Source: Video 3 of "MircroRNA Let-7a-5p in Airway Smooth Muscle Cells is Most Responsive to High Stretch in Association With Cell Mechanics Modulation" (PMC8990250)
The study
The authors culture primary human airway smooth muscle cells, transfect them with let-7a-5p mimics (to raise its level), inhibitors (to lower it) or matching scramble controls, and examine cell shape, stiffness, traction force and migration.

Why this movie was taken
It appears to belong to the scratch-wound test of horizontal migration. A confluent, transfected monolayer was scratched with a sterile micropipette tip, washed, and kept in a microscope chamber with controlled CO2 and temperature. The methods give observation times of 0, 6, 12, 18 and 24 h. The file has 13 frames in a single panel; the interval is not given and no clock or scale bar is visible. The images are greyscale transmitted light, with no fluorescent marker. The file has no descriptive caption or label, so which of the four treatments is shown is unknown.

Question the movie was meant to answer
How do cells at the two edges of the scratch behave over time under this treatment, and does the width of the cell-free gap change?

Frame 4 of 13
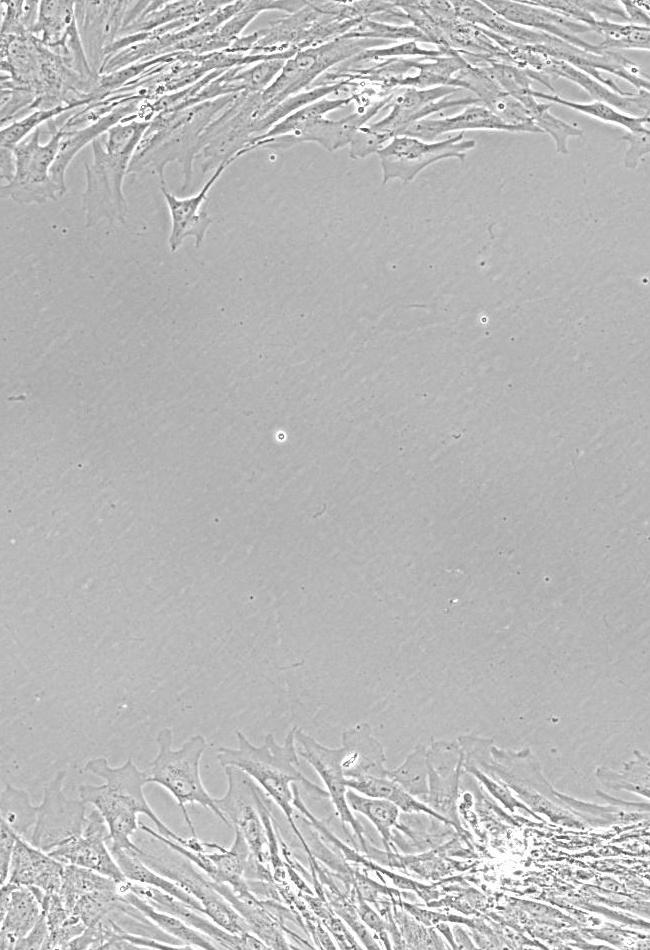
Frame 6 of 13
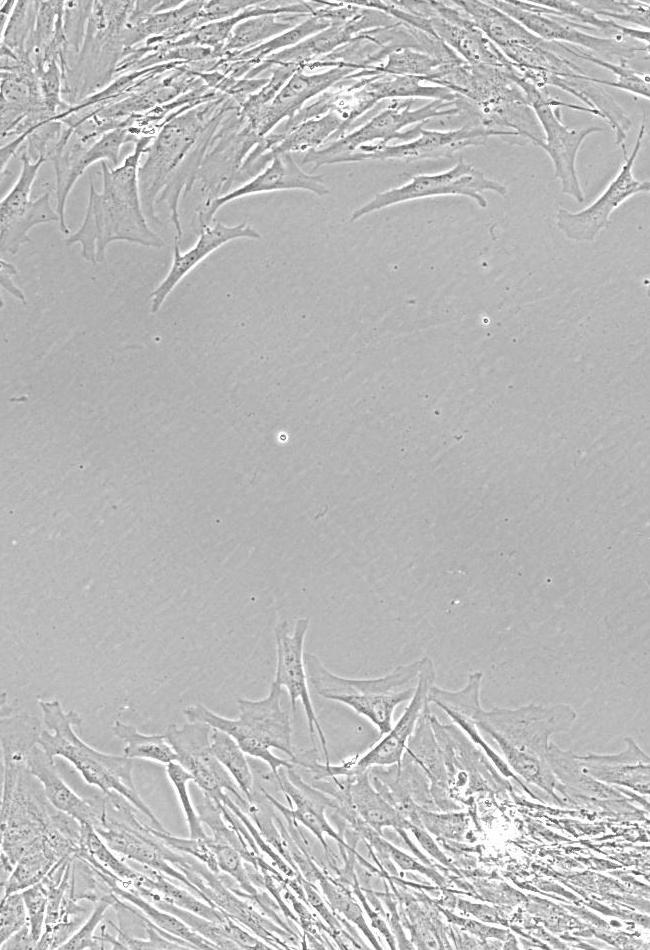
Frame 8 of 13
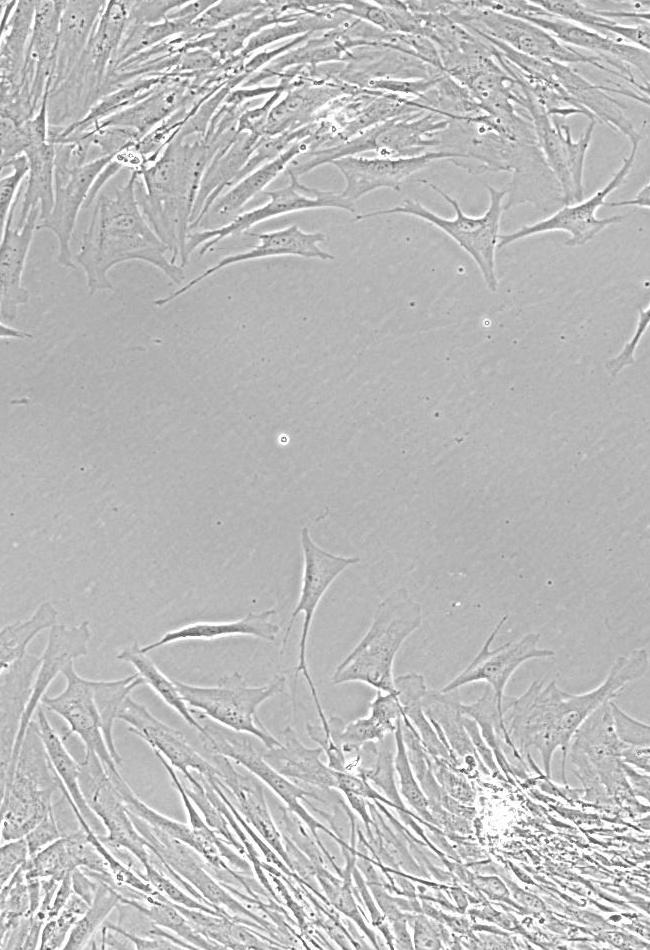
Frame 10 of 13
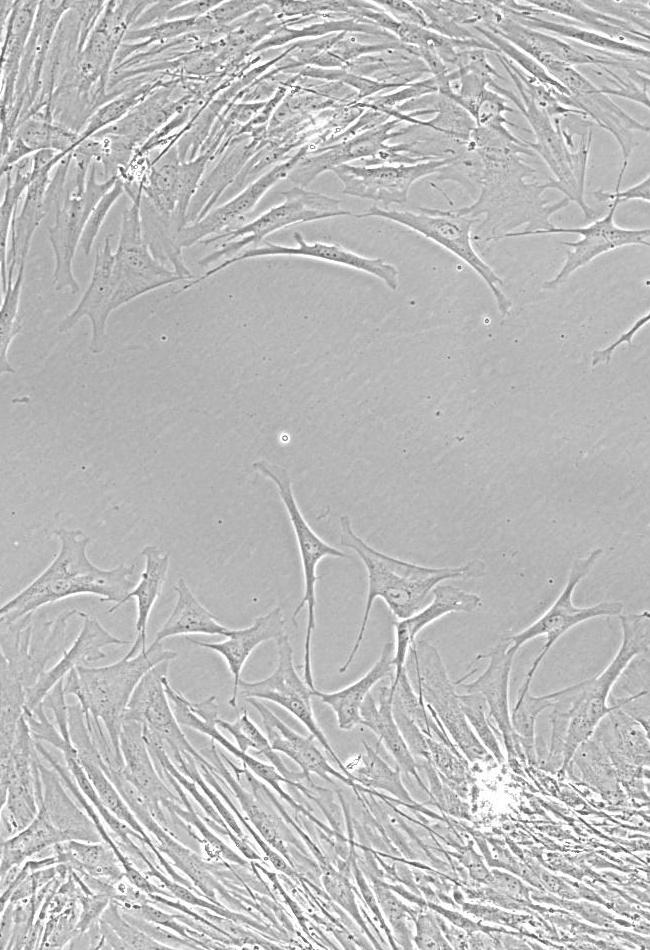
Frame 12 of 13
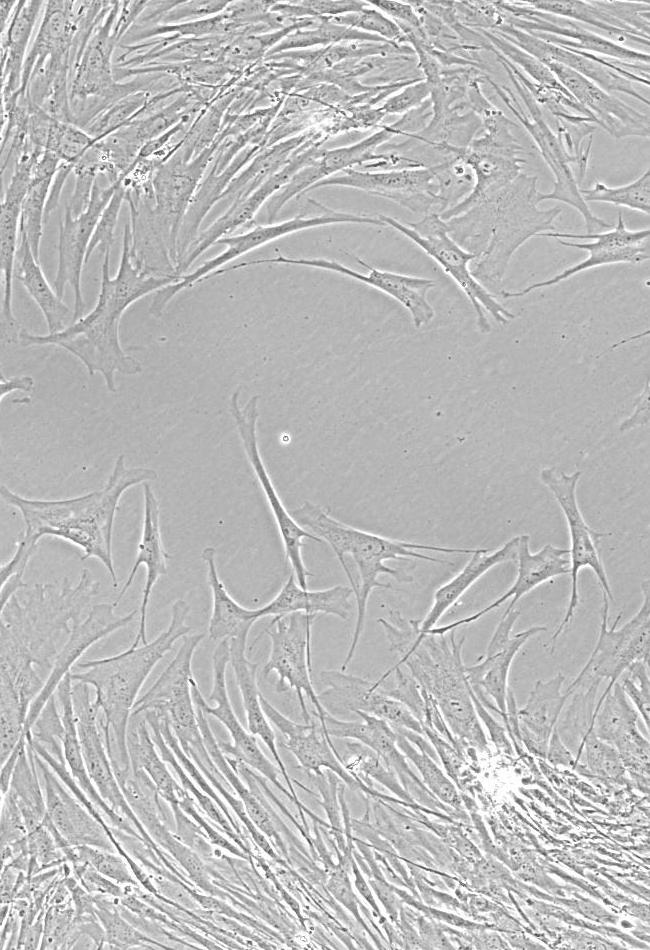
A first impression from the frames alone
A former leading tip becomes a long-lived anchor while the cell reverses away from it. Seen: the early leader's inward-pointing tip reaches its deepest position around frames 5-7. It then stays near the same spot, shifting only slightly, while the body slides along the cut and the tip thins into a tail. In later frames the tails or ends of other upper-margin cells meet near this spot. Known: migrating cells usually disassemble rear adhesions, and reversal usually follows front collapse. Inference: here the front seems to have kept its grip while losing its protrusive identity, so strong, mature adhesions at a stalled front may turn it into the rear. This would explain how a leader can cross free space and still stop closing the wound. The notes recorded the reversal but not that the old front stayed pinned.

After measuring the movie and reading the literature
A crawling cell's old front becomes its tail
At a scratch edge, one airway muscle cell turned back while its old leading tip stayed roughly in place for about five frames as a thinning tail and then slipped loose; two other hand-picked cells look similar, and why the tip holds was not tested.

The cause proposed by the first reader cannot be tested here: there is no adhesion marker, no Rac or RhoA signal, no minutes-scale sampling and no treatment label. What can be checked is where the tip and body go.

In 1 of 1 cell named, a leader moves into the gap, turns, and leaves its old front roughly in place. Against fixed specks (drift about 5 px or less from frame 2 on), the tip spreads over 21-27 px in frames 5-9, depending on whether a faint thread counts as its end, while the body travels about 118 px in frames 6-9. The outline is continuous on bare substrate, so the tail is very probably the same cell's former front.

The observation is overstated in two ways. The anchor is not shown to last to frame 12: the end fades from frame 9, a separate piece lies there at frame 11, and by frame 13 the tail end has retreated about 75 px. An automatic trace disagrees in part, still finding a dark point near the old site at frame 10. And neighbours' ends meet 30-40 px away, along the tail; a second cell later passes the site, so closure is not blocked there.

The proposed order also fails in this cell. A rival lobe is visible at frame 4 and a branch at frame 5, while the inward tip is still advancing by about 50 and then 15 px. Competition between protrusions, with the loser thinning into a tail and slipping, is the simplest reading, but it is inference.

Two look-alikes were followed, chosen by eye. Cell 3 in the same bay holds its left tip within about 10 px in frames 5-9, but its body moves right only to frame 7 and then drifts back, and whether that tip had led is unclear. In Video1 one front arm holds within a few pixels in frames 7-9 and then retreats about 50 px; its body first moved slightly the other way. That is 3 of 3 followed and 1 of 3 other movies, not a frequency. By eye, the lower-edge leader's ordinary tail held less well.

The source passages, Figure 4 and the tables do not report this; Figure S5 was unavailable. The nearest paper opened, PMC7463699, covers long-lived rear adhesions and reversal after failed tail retraction; PMC12757058 covers losing arms and stick-slip. Only the setting is new. Interest is low.

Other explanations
1) The reader's cause: strong, mature adhesions at a stalled front turn it into the rear (about 10%). Required test (adhesion marker, many stalled tips) could not be run. For: the tip holds while thinning. Against: the rival branch appears before the stall (1 of 1 cell where order was read). 
2) Turn triggered by contact with neighbours (about 8%). For: the cell is still at the sheet at f4-f5. Against: its inward tip faces free space. Not tested. 
3) Tip let go and re-attached, or a new tail formed there between frames (about 4%). For: coarse sampling, tip shifts of 13-15 px per frame in f5-f8. Against: near-constant position and continuous outline. After f11 overlap makes identity uncertain. 
4) A special sticky spot (about 2%). Against: similar tips at two other places, and a second cell later passes this site. 
5) Drift or display artefact (about 1%). Against: specks stay within about 5 px.

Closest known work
All opened by keyword passages unless stated. 
NEAREST: PMC7463699. Spreading Rat2 fibroblasts; cites long-lived rear adhesions that stabilise the tail, and shows FAK-depleted cells that fail to retract the tail and reverse. Same: rival poles, reversal, persistent attachment. Differs: knock-down, and there the old rear becomes the front. 
PMC12757058: branched cells on networks; winning and losing arms, slip-bond adhesion, stick-slip release. Differs: patterned lines, endothelial cells and macrophages. 
PMC11062138: review of 1D mesenchymal migration with reversals and stick-slip. 
PMC5863766: reverse turns in chemotaxing AX2 cells, new front and rear formed. 
PMC5988567: neural crest collisions; adhesions near the contact begin to vanish from 30 s, a contrast case. 
PMC5087690: erratum only. 
Myosin IIB rear papers and the Kif1C trailing-adhesion paper were seen only as references, not opened. 
LEFT AS NEW: only the setting, airway smooth muscle at a scratch edge, in one clear cell and two weaker ones.

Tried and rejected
Drift as cause: rejected. Automatic tail tracking: agrees for f5-f8, then breaks or is contaminated; its f10 value supports longer attachment than my reading. For cell 3 it agrees for f5-f8 and is contaminated at f9. Tail from another cell: rejected for f5-f9 only. Common anchoring point for neighbours: not supported, 30-40 px away. Anchor to frame 12: not supported. 'Common behaviour': withdrawn, since no census was made. Treatment effect: not testable. Nine of nine literature searches gave no direct match for a front-turned-rear at a smooth muscle wound edge.

